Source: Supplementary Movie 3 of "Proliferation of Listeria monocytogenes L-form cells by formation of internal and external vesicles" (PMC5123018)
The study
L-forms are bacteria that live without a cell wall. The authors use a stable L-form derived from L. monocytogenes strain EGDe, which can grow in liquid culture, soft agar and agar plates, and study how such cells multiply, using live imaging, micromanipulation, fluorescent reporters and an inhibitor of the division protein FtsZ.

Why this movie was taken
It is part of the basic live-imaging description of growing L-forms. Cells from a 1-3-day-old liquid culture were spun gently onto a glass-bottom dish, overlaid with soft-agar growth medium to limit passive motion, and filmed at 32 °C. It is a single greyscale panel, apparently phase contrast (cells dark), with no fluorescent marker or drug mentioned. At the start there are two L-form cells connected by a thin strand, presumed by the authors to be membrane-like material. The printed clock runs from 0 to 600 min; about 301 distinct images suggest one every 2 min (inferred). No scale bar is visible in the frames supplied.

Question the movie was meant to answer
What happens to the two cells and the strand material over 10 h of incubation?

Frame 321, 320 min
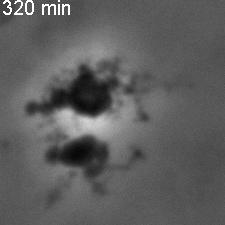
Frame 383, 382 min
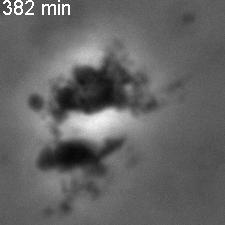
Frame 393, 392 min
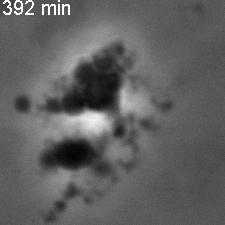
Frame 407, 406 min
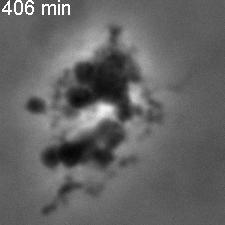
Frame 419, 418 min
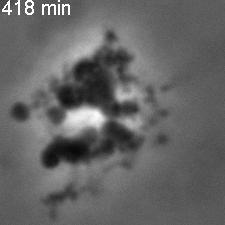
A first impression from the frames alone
The original tail may have been taken into the arm and lobes that later became cell-like bodies. The frames show the thin beaded tail shortening into a thick, dark, straight arm by about 377-383 min and the tail end becoming untraceable. Large lobes then swell on that same side by 394-406 min, and these lobes supply the bodies that part from the cell after 468 min. The inference is that strand membrane was not inert but served as a store, or a pre-formed site, for building new bodies. That bears directly on the fate of strand material, which the notes left open.

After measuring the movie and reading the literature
The tail's tip stays beside the new arm
In one wall-less Listeria cell, a thin tail that seemed to be pulled in to build new bodies still appears to have its end outside the cell when the new arm is longest, so recycling of the tail is not shown, although its root may have swollen.

The deciding test, whether tail membrane enters the new bodies, needs a membrane label and cannot be run on this movie. A second test, continuous tracking of the tail, came out weak: the limb joining kink to tip was found in 25 of 45 frames, and in 1 of 8 in the critical frames 377-391. What follows concerns one cell.

The arm and lobes are real. At frame 383 a straight dark arm leaves the right flank of the smaller cell, and lobes lie there through frames 393-411. The claim that the tail shortened into them is not borne out. From about frame 189 the tail is a V, with a kink near (97,192) and a bead at its tip near (130,157). The arm starts elsewhere, as a bud on the flank at frames 307-317; later, arm and V lie side by side, for example in frames 339-343, 351-353 and 361. A separate dark spot lies in the bead window in 45 of 45 frames and in the kink window in 42 of 45. These are windows, not tracked identities: in the critical 8 frames the spot sits at the bead's own position in 6, and some kink detections may be a second, left-hand strand. In frames 381 and 383, when the arm is longest, the bead position is clearly occupied and separated from the arm. Lower strand area dips at 377-391, then recovers, and fades mainly after 437.

A root-swelling version stays open. A grey lobe sits where the tail leaves the cell from about frame 241 and links to the lower lobe near 409, with 14 of 96 frames missed. A bulge of the cell, or cytoplasm filling a tube, would look the same; the paper shows strands carrying GFP. Material from the upper cell reaches this side and touches the lobes by frames 411-419, so parentage of the later bodies is uncertain.

The source paper cites this very movie for strands becoming cell-like elements, and its legend stresses new strand material. Fig. 1c skips the critical interval; Supplementary Figs 1 and 5 show beaded strands and DNA in some of them. Gram-positive protoplasts fill filaments that bead into daughters. None of three other movies follows a pre-existing tail.

Verdict: arm and lobes confirmed; loss of the tail end not confirmed; recycling not supported, and not fully excluded.

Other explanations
1. Whole tail absorbed into arm and lobes (first reader): predicts loss of bead and lower strand at 377-406 min; a bead-like spot and a lower strand remain. About 8%; the undetected limb at f377-391 keeps it alive.
2. Only part of the tail (the limb or root) absorbed or swollen, the rest remaining: root lobe from f241 to f409. The lobe may equally be a cell-body bulge, filled with cytoplasm through the tube (strands carry GFP). About 35% that root membrane is included; can coexist with the best explanation.
3. The tail broke or was replaced, and the lower strand seen later is the left strand: that strand meets it from about f377. About 20%.
4. The upper cell supplies some of the later bodies: its process reaches y 120-130 at f393-405 and touches the arm-side lobe at f411-419. About 50% for at least some bodies.
5. Focus artefact: global sharpness is stable, but strands flap in and out of focus, which can explain both the reader's lost tail and my missed limb. Not separable here.

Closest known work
Nearest: PMC5123018 (source, opened): same movie; says strands differentiate into cell-like elements. It does not describe this tail, arm or lobe, or test retrieval.
PMC10963365 (opened in passages): in Gram-positive protoplasts, cytoplasm moves from parent into filaments that become strings of beads, detach and fragment. Same: filaments as sites of daughters. Differs: organism; no retrieval in the passages read.
PMC3603455 (opened in passages): tubulation and blebbing in L-form proliferation.
PMC3368840 (opened; no strand keywords matched): Listeria L-form internal vesicles.
PMC4244569 (search abstract only): membrane blebbing and tubulation.
Left as new: nothing established; only the untested possibility that a tail root swells while the distal tail remains.

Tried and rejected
Least-cost path kink to tip against a shifted control: beat the control in 89-100% of frames, but endpoints were chosen as peaks and paths can run through arm or lobe; the direct limb count (25 of 45) is the fairer test and is weaker. Thresholded cell area right of x=97: jumps 0-158 px as lobes connect and disconnect. Fixed-window Laplacian arm detector: too broad to identify the arm, so not used as evidence for it; one of its blank windows was crossed by passing objects. Mass balance between tail and lobes: not possible, phase darkness is not linear and halos overlap. Membrane labelling: cannot be run on this movie.

